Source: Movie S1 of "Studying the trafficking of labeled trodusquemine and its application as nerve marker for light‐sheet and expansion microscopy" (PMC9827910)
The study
Trodusquemine is an aminosterol, a natural compound first isolated from dogfish shark liver. The authors couple it to fluorescent dyes, add it to living human SH-SY5Y neuroblastoma cells and follow where it goes by confocal microscopy; they also test it on fixed mouse brain slices.

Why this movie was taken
It belongs to the experiments comparing the position of the labelled compound with markers of different organelles. It is a time-lapse of living SH-SY5Y cells transiently transfected with LAMP1-mGFP, a lysosome marker (green), and given trodusquemine coupled to Alexa Fluor 594 (TRO-A594, red). Because transfection is transient, cells need not all carry the green marker. In these experiments 5 µM TRO-A594 was given for 15 min and washed out, with imaging at 2 h or 24 h; the time point of this movie is not stated, but it is cited with the 2 h data. Single panel, both colours overlaid. Scale bar 10 µm. 30 frames; the frame interval is not stated and no clock is printed.

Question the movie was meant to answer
Where is the red signal relative to the green-marked compartments, and how do both behave over time?

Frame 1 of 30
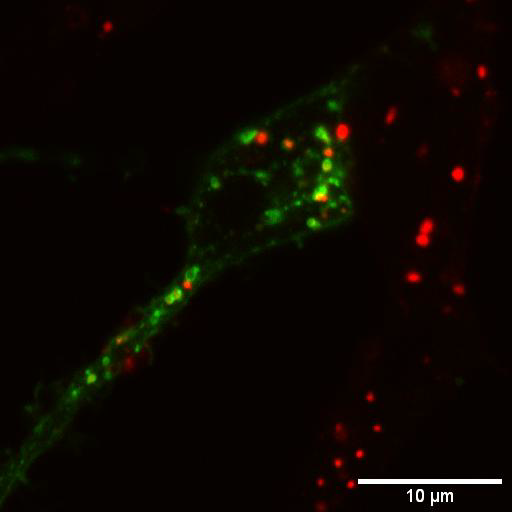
This SH-SY5Y neuroblastoma cell carries LAMP1-mGFP, a glycoprotein of the limiting membrane of late endosomes and lysosomes, which outlines the degradative compartments at the end of the endocytic route. In neuron-like cells these organelles normally travel along microtubules between soma and neurites, meeting and fusing with incoming endosomes. Trodusquemine is a cationic sterol-polyamine that binds anionic membranes, so it probably adsorbs to the plasma membrane and is endocytosed; the experiment asks whether TRO-A594 ends up in lysosomes and moves with them.

Uptake has already happened: TRO-A594 sits in discrete puncta, up to about 1 µm across, with little diffuse signal, as expected of vesicle-held compound. The neighbouring cell has similar puncta but almost no LAMP1-mGFP, so it is probably untransfected; its lysosomes are simply unmarked, and packaging does not depend on the marker.

In the transfected cell, LAMP1 compartments crowd to one side of a dark area that is probably the nucleus and line the neurite, some as rings; faint LAMP1 also traces the cell edge, common with overexpression. The overlap is lopsided. Nearly every bright TRO-A594 punctum in the soma has LAMP1 on or against it, strongly or faintly, except the largest, at the cell edge; many LAMP1 compartments lack TRO-A594. Most of the compound therefore seems to lie in or next to lysosomes while only some lysosomes hold it, though only joint movement can separate shared organelles from close neighbours.

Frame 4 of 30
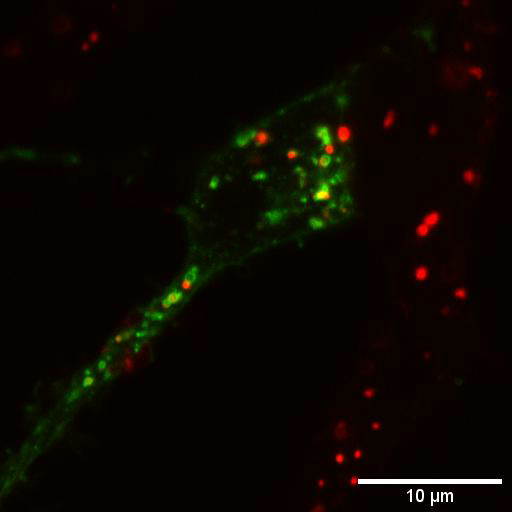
Vesicle transport is already under way. In the unmarked neighbour, a dim TRO-A594 vesicle travels about 1.6 µm in one direction in three even steps of 0.5 to 0.6 µm, as expected of a motor pulling it along a microtubule. Most other TRO-A594 vesicles and lysosomes only jostle by under 1 µm, with no clear long run along the neurite, which suggests crowding, tethering or brief motor pulls; speed cannot be judged without the frame interval.

Some pairings now look like real sharing. One perinuclear compartment opens into a LAMP1 ring with TRO-A594 against one side of its interior, and in the neurite a doubly labelled body shifts about 0.4 µm as a unit. Another TRO-A594 punctum in the soma moves about 0.8 µm while keeping LAMP1 on or beside it. The largest one, at the cell edge, still has no LAMP1 coat; it could be an earlier endosome, or belong to the adjoining cell.

In the unmarked neighbour, a touching pair swivels and shifts without separating, so its members are probably docked. A nearby punctum dims and returns, probably leaving the focal plane rather than losing cargo.

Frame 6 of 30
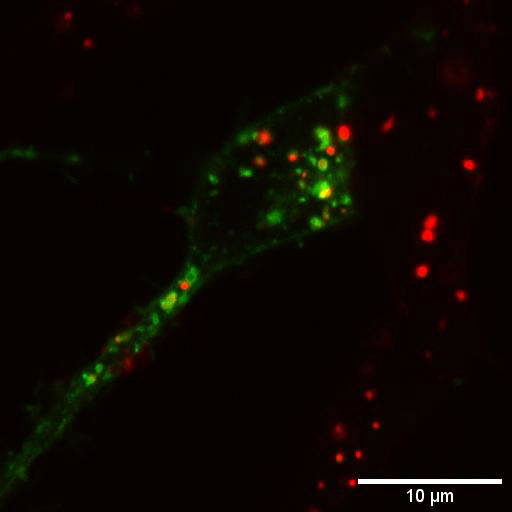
Vesicles in the unmarked neighbour are now moving in opposing directions. Near its far edge, one TRO-A594 vesicle travels about 1.6 µm in the same direction over two steps, while two others, one of them the earlier runner, move roughly 0.8 to 1.1 µm the opposite way. Opposing, persistent shifts rule out simple cell drift and fit bidirectional transport, probably dynein and kinesins on microtubules. Most other vesicles stay confined; the docked pair only swivels, staying in contact.

In the transfected cell, sharing looks firmer. The perinuclear LAMP1 ring keeps TRO-A594 within its outline as it shifts slightly, and the compound is brightest at the ring's centre, where LAMP1 dips a little. That favours cargo in the lumen over cargo held only on the limiting membrane, although the ring is close to the resolution limit. A larger compartment nearby keeps TRO-A594 at one side, so it may be subdivided or two tightly apposed organelles. A doubly labelled punctum beside the nucleus brightens in both signals, probably by entering focus. The large cell-edge punctum barely moves and still lacks LAMP1.

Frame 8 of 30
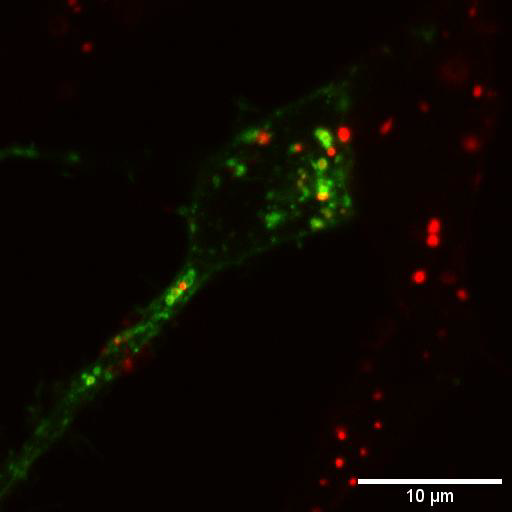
TRO-A594 and LAMP1 now move together in one place, the strongest evidence so far for sharing. In the soma, a TRO-A594 punctum shifts about 0.7 µm, mostly in the second step, and a LAMP1 patch stays pressed against it. A chance neighbour would probably have been left behind, so the pair is either one lysosome or two docked organelles. In the large perinuclear compartment, the TRO-A594 portion swings from its flank to its underside without detaching, which again fits a subdomain or a firmly attached partner.

At the base of the neurite, a doubly labelled body draws about 0.4 µm closer to a TRO-A594 punctum until they nearly touch. This could precede fusion, but no mixing is visible.

In the unmarked neighbour, one vesicle runs about 1.5 µm in one direction, faster in the second step, and blurs as it probably leaves focus. The docked pair shifts together. The cell-edge punctum still lacks LAMP1.

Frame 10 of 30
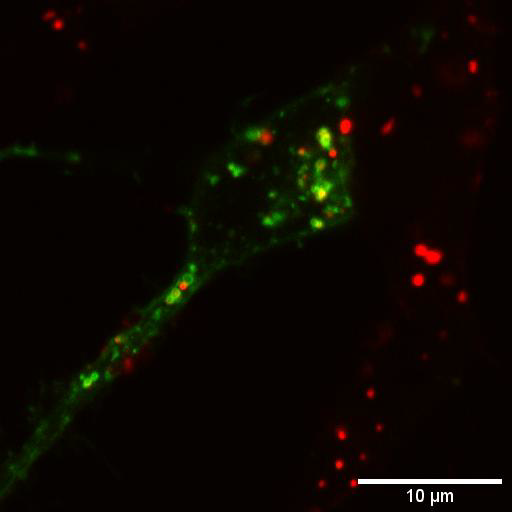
Vesicles in the unmarked neighbour are being pulled and turned at once. The docked TRO-A594 pair moves about 1.5 µm toward a third vesicle while tumbling by roughly 110°, faster in the second step, yet stays joined. This strengthens the case for a physical link, probably with several motors or crossing microtubules producing torque. Farther along that cell, one vesicle runs about 1.5 µm in the first step, then nearly halts, a stop-and-go pattern typical of microtubule transport; another travels about 1.2 µm more steadily.

In the transfected cell, the upper perinuclear LAMP1 compartment becomes more strongly doubly labelled: its TRO-A594 signal rises by about a third while LAMP1 stays level. Cargo delivery would do this, but so would a TRO-A594 vesicle moving over it in depth. The TRO-A594 portion of the large perinuclear compartment shifts from its underside to overlap LAMP1, which now partly surrounds it. This fits cargo in one lysosome rotating or reorganising, with the same caveat about depth. At the neurite base, a TRO-A594 punctum stays wedged between LAMP1 rings without visible mixing, so fusion is unsupported. The cell-edge punctum has moved about 0.6 µm, still uncoated, so it is not immobile.

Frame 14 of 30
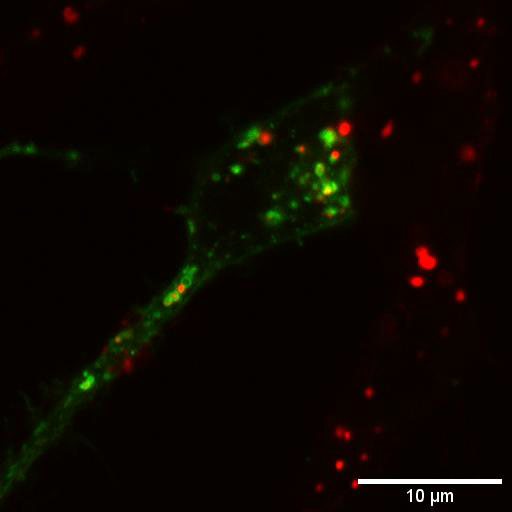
Sharing between TRO-A594 and LAMP1 proves changeable. The upper perinuclear compartment, strongly doubly labelled at first, keeps its LAMP1 while its TRO-A594 falls steadily by about 40% across the interval. Since LAMP1 stays level, the whole organelle has not left focus; cargo within it probably moved out of the optical plane, or a partner organelle slid away. Degradation or leakage is less likely because other vesicles hold their signal. Just below it, a small TRO-A594 punctum ends with a LAMP1 patch pressed beneath it, suggesting contact rather than proven fusion. A doubly labelled body at the lower cell edge dims in both signals and vanishes, as expected if the whole organelle left focus.

In another unmarked cell, two adjacent vesicles part in roughly opposite directions, widening from 0.9 to about 2.8 µm before pausing, which again fits bidirectional microtubule transport. In the first neighbour, one punctum resolves into two about 0.5 µm apart, through fission or the separation of overlapping vesicles. The docked pair keeps turning together, without merging with the third vesicle.

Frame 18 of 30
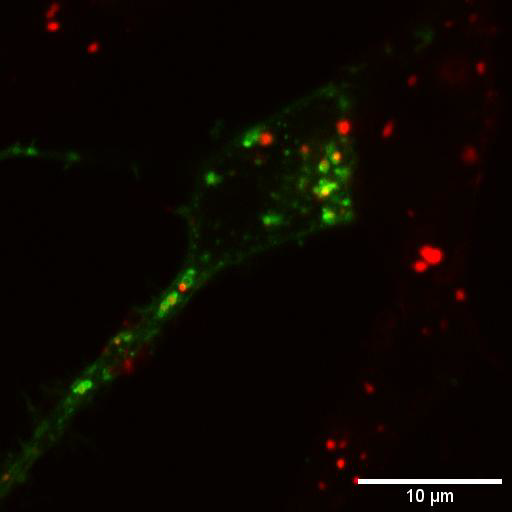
Lysosomes and TRO-A594 vesicles are changing partners, which separates linked organelles from neighbours. The bright LAMP1 compartment beside the cell-edge TRO-A594 punctum shrinks and leaves that position, while the punctum stays put and uncoated; that contact was probably incidental. Just below, the punctum with a LAMP1 patch becomes clearly double-labelled, its LAMP1 rising in the first step and again in the last, through either fusion or closer overlap in depth. Next to it, the perinuclear LAMP1 ring still holds TRO-A594, now off to one side.

Near the opposite edge of the soma, a LAMP1 compartment without visible TRO-A594 elongates, then appears to run about 1.5 µm onto another. Only one body remains, by fusion or overlap.

At the neurite base, the double-labelled body draws away from the wedged TRO-A594 punctum, further weakening the fusion idea there.

In the unmarked neighbour, the third vesicle closes about 1 µm and touches the docked pair, which turns mainly in the last step. All three outlines remain distinguishable, so this is contact, not demonstrated fusion. Elsewhere in that cell, the recently resolved vesicles briefly overlap again, then separate to about 0.8 µm as one drifts away, which argues for two separate vesicles that had overlapped.

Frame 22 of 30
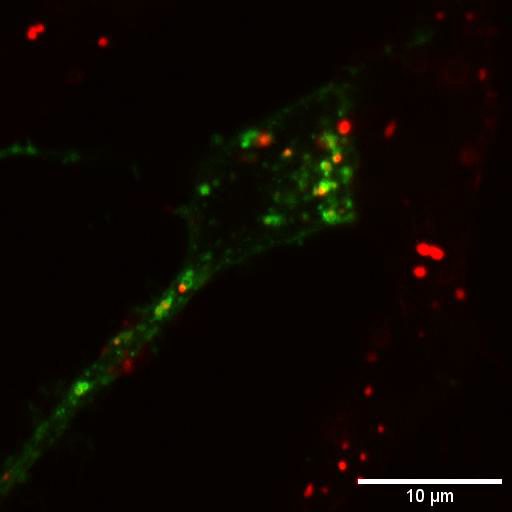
Long-range transport now appears in the unmarked neighbour. One of the two recently parted vesicles creeps about 0.5 µm per step, then accelerates to about 1.3 µm per step, covering some 3.5 µm and briefly blurring as it probably dips out of focus. A slow start followed by a fast run fits a vesicle engaging a motor on a clear microtubule. In the same cell, the third vesicle detaches from the docked pair in the first step and stays apart, so that contact was transient; the pair remains joined but opens into a longer outline, showing two distinct bodies.

TRO-A594 cargo also meets LAMP1 membrane on the move: in the mid-soma, a punctum with little LAMP1 travels about 1.2 µm away from the perinuclear cluster in the first two steps, then halts. LAMP1 appears against it as it slows and overlaps it by the end. A vesicle docking with a small lysosome fits this order, though overlap in depth could look the same.

Below the cell-edge punctum, which remains uncoated, a LAMP1 strand about 2 µm long forms and reaches the doubly labelled vesicle. That vesicle's LAMP1 peaks in the first step, then falls by about 40% but stays above its earlier level, so shifting overlap explains part of the change and neither fusion nor lasting docking is excluded.

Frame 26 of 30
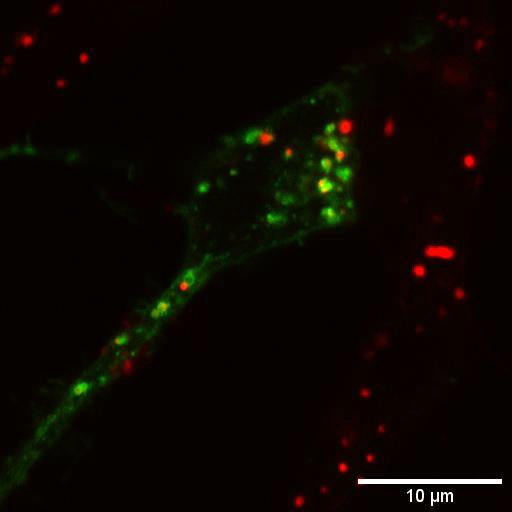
A persistent link between TRO-A594 and LAMP1 gains support in the large perinuclear compartment: its TRO-A594 portion swings from the lower to the upper flank, mainly in the second step, then overlaps LAMP1 more fully without detaching. This fits a turning lysosome with uneven cargo or a docked partner. The mid-soma punctum instead loses part of its LAMP1 overlap while its TRO-A594 holds, which weakens the case that the encounter in the last note ended in stable fusion. Near the still-uncoated cell-edge punctum, the elongated LAMP1 structure resolves into two bodies, through fission or separation of overlapping lysosomes.

In the unmarked neighbour, a dim, blurred disc sharpens almost in place into a bright TRO-A594 vesicle in the third step, supporting vertical movement rather than cargo change as a cause of apparent brightening. The long-running vesicle slows over two steps, covering about 1.1 µm, and stops. The docked pair first turns, then shifts about 0.6 µm, still joined. In the other unmarked cell, one vesicle covers about 1.7 µm, mostly in the second step, before nearly halting: again stop-and-go transport.

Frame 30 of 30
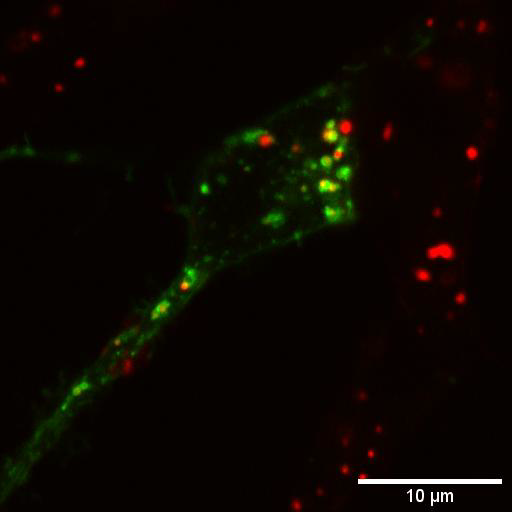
Lysosomes and TRO-A594 vesicles keep making and breaking contacts. Beneath the still-uncoated cell-edge punctum, blurred TRO-A594 beside a LAMP1 compartment sharpens in the second step, then overlaps it through the end; docking or fusion would fit, as would movement in depth. The large perinuclear compartment lengthens and ends with two TRO-A594 foci, still within LAMP1 signal, supporting lasting association whether it is one lysosome or two apposed ones. The mid-soma punctum instead moves about 0.6 µm away from its remaining LAMP1 patch and dims, further evidence that this encounter was transient.

In the other unmarked cell, two vesicles close from about 2.4 to 1.1 µm, then part again to 2.3 µm, a reversal consistent with switching between opposing motors. The neighbour's docked pair bends but stays joined.

Overall, TRO-A594 remains vesicular and mobile. Nearly every bright TRO-A594 punctum inside the transfected cell has LAMP1 on or against it, strongly or faintly; the lasting exception is the cell-edge one, which may belong to the neighbour. Many lysosomes still hold none. Late endosomes and lysosomes are therefore probably the main destination visible here, reached unevenly, and nothing seen requires a second one.

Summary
SH-SY5Y cells hold TRO-A594 in discrete vesicles, as expected after adsorption to the plasma membrane and endocytosis, although uptake itself preceded the movie. From frame 1, the transfected cell's LAMP1 compartments cluster beside the probable nucleus and line the neurite. Nearly every bright TRO-A594 punctum in that cell has LAMP1 on or against it, but only some LAMP1 compartments hold TRO-A594. Most organelles jostle locally. In unmarked cells, some vesicles run 1 to 2 µm, pause or reverse from the first frames to the last, and one covers about 4.6 µm between frames 18 and 24, consistent with opposing microtubule motors.

Contacts differ in stability. One TRO-A594 pair tumbles but stays joined through frame 30, whereas a third vesicle touches it by frame 18 and detaches in the next frame. In the mid-soma, LAMP1 meets a TRO-A594 punctum by frame 22, but they have parted by frame 30. The upper perinuclear compartment gains TRO-A594 up to frame 10 and loses it again by frame 14 while its LAMP1 stays level. The large perinuclear compartment keeps both signals as it rotates and ends with two TRO-A594 foci. Fusion is never clearly shown; in other cells, late endosomes and lysosomes exchange contents by transient kissing as well as full fusion (PMC5026700). Little diffuse signal is seen, so there is no sign of large-scale release into the cytosol. Real speeds are unknown without a frame interval.

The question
The movie answers it largely. TRO-A594 in the transfected cell is mostly in, or firmly attached to, LAMP1 compartments. The best evidence is the large perinuclear compartment (frames 1 to 30), the perinuclear ring that carries TRO-A594 as it shifts, and doubly labelled neurite bodies that move with both signals (frames 14–30). In that ring TRO-A594 is brightest at the centre, where LAMP1 dips slightly (frames 5–9), which supports the authors' description of the compound as mostly in the lysosome lumen; most other compartments are too small to tell. The neighbour's equally bright puncta give almost no signal in the LAMP1 channel, so the faint LAMP1 on some puncta is not dye bleed-through. The lasting exception is the cell-edge punctum, which may belong to the adjoining cell. The reverse does not hold: roughly a third of LAMP1 compartments are clearly doubly labelled and many show no TRO-A594. Uneven loading is not unusual; in other cells, dextran was in about 28% of LAMP1-only vesicles after 30 min and 57% after 1 h (PMC3200357). Both populations are mobile and their overlap changes, partly through focus. One optical plane cannot fully separate lumen, membrane and close docking, and puncta in unmarked cells cannot be assigned to lysosomes.

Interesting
1. One large TRO-A594 punctum in the soma, away from the main cluster, stays beside a bright LAMP1 structure in all frames and itself carries only faint LAMP1. This may be a late endosome tethered to a lysosome and still poor in LAMP1, or a lysosome lying partly out of focus. Persistence and faint LAMP1 are fairly certain, identity is not. Rab5 and Rab7 markers with fast z-stacks would test it.

2. Two doubly labelled neurite bodies move away from the soma between frames 14 and 30, by about 1.1 µm for the nearer and 0.6 to 0.7 µm for the farther, while another between them barely moves. This argues against whole-neurite drift and may reflect slow kinesin-driven transport. The farther one was met by a LAMP1 compartment without visible TRO-A594 by about frame 10; the two stay side by side to the end, and the second stays poor in TRO-A594, so lasting contact need not share cargo. The displacement is moderately sure, the mechanism speculative. Timed imaging with nocodazole or kinesin-1 knockdown would test it, with unloaded cells showing whether TRO-A594 alters transport.

3. The unmarked neighbour's pair stays joined while rotating and bending, suggesting a tether or one constricted organelle. The lasting link is highly likely, its nature unknown. Correlative electron microscopy, or photobleaching one lobe to test cargo exchange, could distinguish these.

